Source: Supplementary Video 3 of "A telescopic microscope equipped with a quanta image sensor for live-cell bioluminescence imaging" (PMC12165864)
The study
The authors build a bioluminescence microscope (the QIScope) around a very sensitive quanta image sensor camera and test it on live cells that make their own light, so no excitation lamp is needed.

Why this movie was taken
It is one of several examples with luciferase sent to different places in mouse embryonic fibroblasts (MEFs). Here NanoLuc carries the Lck myristoylation/palmitoylation sequence (Myrpalm–NLuc), which targets it to the plasma membrane. The substrate is Nano-Glo Vivazine. Single panel, one channel; false colour shows light intensity, from black (low) through purple and orange to pale yellow (high). Contrast is set low, to suit the bright signal of the cell itself. Each frame is a 20 s exposure, and the movie was denoised with a neural network trained on averages of neighbouring frames. The printed clock (read as min:s) runs from 00:00 to 20:00 over 61 frames, about 20 s apart. Scale bar 30 µm. The white arrow was added by the authors to mark a place of interest. No drug treatment is mentioned.

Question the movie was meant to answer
How does the membrane-targeted signal in the cell change over time, if at all, especially near the arrow?

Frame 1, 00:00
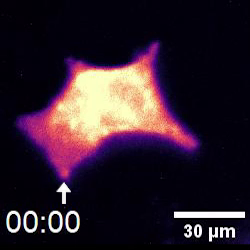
This mouse embryonic fibroblast is well spread and held under tension: its edge curves inward between five pointed corners, roughly 75 µm across at the widest. In fibroblasts generally, such corners are anchored by integrin adhesions while actomyosin pulls the free edge between them into arcs. Neither adhesions nor actin is labelled here.

The cell makes NanoLuc carrying the Lck myristoyl/palmitoyl anchor, which holds the enzyme on the inner face of the plasma membrane. NanoLuc oxidises furimazine without needing ATP; Vivazine is a protected form that cells slowly convert, sustaining the glow. Light therefore reports enzyme amount multiplied by substrate and oxygen supply, not membrane alone.

Light summed through the cell's depth makes the thick body brightest, and its patches probably also include reporter on Golgi or endosomal membranes, where palmitoylated proteins cycle. A dimmer oval within the body is probably the nucleus, which should lack this reporter. The broad sheet leading to the arrowed corner is dimmer, as expected of a thin lamella, yet the corner's tip is locally brighter, suggesting folded or thickened membrane there. The movie asks whether this corner holds, extends or retracts, and whether reporter redistributes over 20 minutes without excitation light.

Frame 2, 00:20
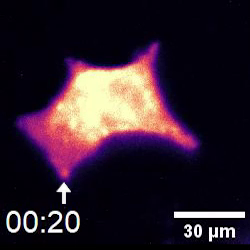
The fibroblast holds its shape over these 20 seconds: all five corners, including the arrowed one, stay where they were and the arcs between them keep their curvature, so pull and anchorage are probably in balance. Fibroblast edges in other work typically move around a micrometre per minute or less, so a slow advance or retraction could still be hidden in one interval.

The Myrpalm–NLuc light is also steady in the body and the thin sheet, which suggests that substrate conversion and enzyme turnover are not changing quickly. The bright spot at the arrowed tip persists in the second exposure, making a chance burst of photon noise less likely and a real local excess of membrane more likely, although the denoising draws on neighbouring frames. Its slightly more compact look is within flicker. The patches in the cell body keep their arrangement, so no large-scale movement of internal reporter pools is visible yet.

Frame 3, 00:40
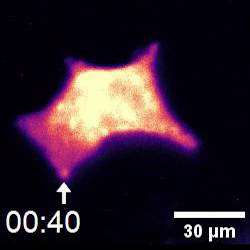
The fibroblast still holds its shape and its light output: the arrowed corner, the other four corners and the arcs between them have not measurably moved, and the body and thin sheet glow about as before. Tension and anchorage therefore probably remain balanced, with substrate supply near steady over these 40 seconds.

The persistence of the brighter tip is informative. In other cells, a lipid-anchored Src-family kinase diffuses along the inner leaflet at 0.76 µm² per second (PMC7563750), so a freely mobile excess in a patch about 3 µm wide should spread out within seconds. Its survival, with no dimming so far, favours something that maintains it, such as folded or thicker membrane at the corner, or reporter held on a cluster of vesicles there; this blurred, depth-summed view cannot separate them.

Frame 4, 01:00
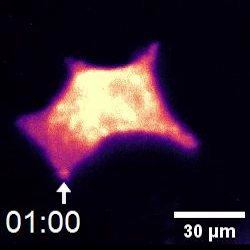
The fibroblast shows no clear change over this interval. The arrowed corner neither extends nor retracts, the other corners stay in place, and the arcs between them keep their curvature. Over the first minute, any net edge movement is therefore smaller than this blurred outline can reveal, which fits a cell whose pull is still balanced by its anchorage.

The Myrpalm–NLuc excess at the arrowed tip remains and looks slightly broader, without the dimming expected if reporter were steadily leaving. A maintained membrane fold or vesicle cluster therefore remains more likely than a freely spreading patch. The thin sheet's nearly steady glow also argues against rapid substrate depletion. One caution: the brightest part of the cell body is at the top of the display range, so modest changes in its internal reporter pools could go unseen.

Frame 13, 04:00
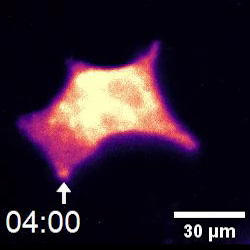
The fibroblast has enriched Myrpalm–NLuc at the arrowed corner while keeping its overall shape. The tip spot began to brighten at about 02:20 and has held roughly a quarter above the neighbouring sheet through the last minute, so this is more than flicker. The sheet itself has dimmed by only a few percent, which argues against a cell-wide rise in substrate and for more reporter-bearing membrane at the tip itself. The membrane there may be folding or thickening, or vesicles may be arriving and collecting; no individual vesicle is resolved. The corner's outline has not clearly advanced, so enrichment is not yet linked to protrusion.

In the cell body, the internal patches have rearranged subtly at their margins, and the dim oval, probably the nucleus, stands out a little more clearly. This fits slow shifting of Golgi or endosomal membranes around it, though saturation and denoising limit that reading. The corner nearest the nucleus has just begun to move: it drew back by under half a micrometre to 03:00, then pushed out again by about 0.7 µm while narrowing. The other corners and the arcs hold, so tension and anchorage still appear broadly balanced after four minutes.

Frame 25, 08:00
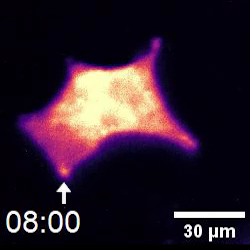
The fibroblast is now remodelling its edge at separate corners while its overall spread holds. The corner nearest the nucleus, opposite the arrowed sheet, has pushed out nearly 2 µm since 04:00 and become a narrow stalk with a blunt end. That is a little under 0.5 µm per minute, ordinary for a fibroblast edge; the push is probably local actin assembly, though the narrowing stalk could also mean membrane pulled in from its sides. The sheet's other corner, beside the arrowed one, has instead faded and drawn back by roughly 1 µm.

The arrowed corner does not protrude. Its Myrpalm–NLuc spot brightened further within the first half-minute, to between a third and two-fifths above the sheet, and has stayed there. It shifted about 1 µm inward, mostly by 05:00, and then stopped, so the enriched membrane may be a fold or vesicle cluster drawn toward the body and then held. The far corner on the other side of the long concave arc also carries a bright streak, so local enrichment is not unique to the arrow.

The brightest internal membrane reaches less far into the base of the sheet, but the light there has fallen by only about as much as in the sheet itself. A slight general dimming could therefore explain this as well as organelle movement.

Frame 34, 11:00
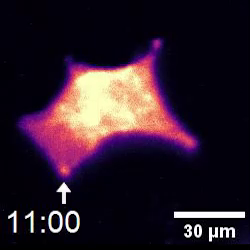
The fibroblast is thinning two of its corners while its overall footprint holds. At the corner nearest the nucleus, the stalk's neck has narrowed and the tip has rounded into a bead, which has come back by about 0.4 µm rather than advancing. The neighbouring corner across the short concave arc also shows a more distinct knob, and the arc between the two has withdrawn by about 0.3–0.4 µm. This resembles retraction fibres in other migrating cells, membrane tethers left as the edge withdraws from an attached tip, so at this stage withdrawal explains the stalk's shape better than actin-driven protrusion does.

At the arrowed corner, the Myrpalm–NLuc spot is rounder and slightly dimmer, but it has moved inward by no more than about 0.4 µm. The corner's outer edge has come in by a similar amount, so the tip may be retracting a little and carrying its enriched membrane with it. The spot remains compact, which still fits a fold or vesicle cluster.

In the cell body, the brightest area has shrunk only slightly around the probable nucleus, and the sheet's light is nearly constant. Internal membranes and substrate supply both look close to steady over these three minutes, though saturation could hide changes in the brightest pool.

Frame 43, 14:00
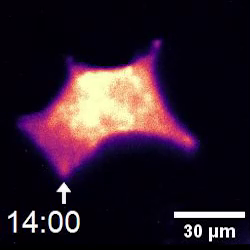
The fibroblast has lost the compact Myrpalm–NLuc concentration at the arrowed corner, while the corner itself has drawn in by only a few tenths of a micrometre. Between about 11:20 and 13:00 the round spot lengthened toward the cell, the centre of the enrichment shifting about 2 µm inward as it faded from about 30% to about 10% above the sheet; this weaker streak persists to 14:00. Because the sheet behind it has dimmed by only a few percent, general substrate depletion is an unlikely cause. A membrane fold may have opened and flattened from the tip inward, or clustered vesicles may have spread out, fused or moved toward the body. Once released into the plasma membrane, reporter could then disperse quickly by diffusion. No separate carrier is resolved, so the inward shift is not proof of transport.

At the corner nearest the nucleus, the bead and its stalk are slightly fainter but remain extended, consistent with a still-attached retraction fibre. The probable nucleus stands out a little more, partly because the whole cell is slightly dimmer. The arcs hold, so tension and anchorage remain roughly balanced.

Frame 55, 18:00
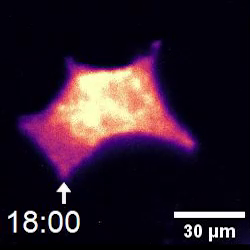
The fibroblast has now lost the Myrpalm–NLuc excess at the arrowed corner. The elongated remnant seen at 14:00 had faded by about 15:20, and since then the tip has been no brighter than the sheet behind it. The sheet keeps its glow, so local unfolding of membrane or dispersal of a vesicle cluster still explains this better than falling substrate. Once loose in the plasma membrane, so little reporter would be too dilute to see. The strong enrichment was therefore a transient of roughly ten minutes. It ended without protrusion: the corner's edge now sits about 1 µm inside its starting position, although the fading spot makes that edge look further in than it is, and it has not moved clearly since 14:00.

The far corner's streak was weakest near 17:00 and is already recovering. The bead nearest the nucleus has become a fainter, more even stalk, and its tip has come back by between half and one micrometre. The short arc beside it has also withdrawn slightly further, so the body may be creeping away from that stalk.

In the cell body, the brightest reporter pool has broken up further, leaving small bright spots around the probable nucleus that could be endosomes or Golgi fragments. A modest drop in body signal near the display limit could exaggerate this break-up.

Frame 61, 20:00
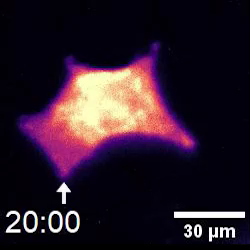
The fibroblast ends the recording without rebuilding the Myrpalm–NLuc excess at its arrowed corner. A faint enrichment just behind the tip stays within flicker, so the excess has now been absent for more than four minutes. The corner has kept its pointed shape, about 1 µm inside where it began. It therefore gained and lost far more reporter than its small retraction would suggest, and local folding or vesicle clustering may come and go without the corner letting go, though neither folds, vesicles nor adhesions were resolved.

The far corner across the long arc has a compact bright spot at its tip again, recovered from its low near 17:00. Each corner therefore probably gains and loses membrane on its own schedule.

The stalk nearest the nucleus has shortened by under 1 µm and faded, fitting a slowly recoiling retraction fibre. The short arc beside it has withdrawn by about 0.6–0.8 µm since the start, while the long arc on the other side has moved outward by about half a micrometre. The edge beside the arrowed sheet has not moved, so this is probably a small shift of the cell body rather than of the whole view. Internal pools keep rearranging, with some small spots fading or merging. The sheet is steady over these last two minutes but about a tenth dimmer than at the start, so substrate supply or active enzyme has probably declined modestly.

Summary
This fibroblast carries NanoLuc on lipid anchors at its plasma membrane, so its light reflects reporter-bearing membrane, summed through depth, multiplied by substrate and oxygen supply. The cell kept its five-cornered spread for 20 minutes, probably because contractile pull stayed balanced by adhesion, although neither was labelled.

Within that nearly stable outline, membrane was locally remodelled. The arrowed corner had a small reporter excess at 00:00. It began to brighten at about 02:20, was about a quarter above the sheet by 04:00, and was brightest from 04:20 to about 09:00, when the spot sat about 1 µm further inward. It then dimmed, lengthened toward the cell between about 11:20 and 13:00, and was gone by about 15:20. The corner's edge ended about 1 µm inside its starting position. The corner nearest the nucleus extended about 2 µm by 08:00, thinned into a beaded stalk by 11:00–14:00, and had lost most or all of that extension by 20:00. The sheet's other corner drew back by about 1 µm, and the body edged by about half a micrometre away from the short arc. Bright internal pools, probably Golgi or endosomes, shrank and broke up. The thin sheet dimmed by about a tenth, so light output probably fell modestly.

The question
The membrane-targeted signal does change, mainly locally. Near the arrow, reporter enriched at the tip, strengthened between 02:20 and 04:40, shifted slightly inward, then dispersed between about 09:20 and 15:20, while the corner did not advance and retracted by about 1 µm. Part of that retraction may be an effect of the fading spot on the blurred edge. The tip went from about 35–40% above the adjacent sheet to no brighter than it, whereas the sheet lost only about a tenth, so general decline cannot explain the loss. The movie answers partly: 00:00, 08:00, 14:00 and 18:00 show the change clearly, but not whether folds, vesicles, reporter clustering or a captured extracellular vesicle caused it.

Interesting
The corners gained and lost reporter independently: the arrowed spot disappeared, while the far corner showed smaller swings of about a tenth, with a low near 17:00 and a bright spot again at 20:00. This could mean local cycles of folding or vesicle delivery. I am fairly sure of the asynchrony, unsure of the cause. In other cells, an Lck-based reporter was a poor proxy for the amount of plasma membrane (PMC7443568), so clustering of reporter without extra membrane is also possible. A lipid dye alongside would test for extra membrane, a cytosolic luciferase would test for thickness, and TIRF with vesicle markers would test delivery.

The corner nearest the nucleus extended, thinned and then shortened. It may have protruded on actin and then become a retraction fibre as the short arc withdrew. The length change is fairly certain, the mechanism is a guess. Retraction-fibre tips can swell into migrasomes, but these take hours to form (PMC11473597), and this bead faded within minutes. Labelled actin and paxillin, with Arp2/3, formin or myosin inhibition, would test the mechanism.

The brightest internal pool broke up around the probable nucleus. Reporter-bearing Golgi or endosomes may have dispersed, or a falling signal near the display limit may have revealed existing gaps. Light elsewhere in the cell fell by roughly a tenth, so confidence in real dispersal is low. Unsaturated data with Golgi and recycling-endosome markers would distinguish these; blocking palmitoylation would test whether lipid cycling supplies the pool.

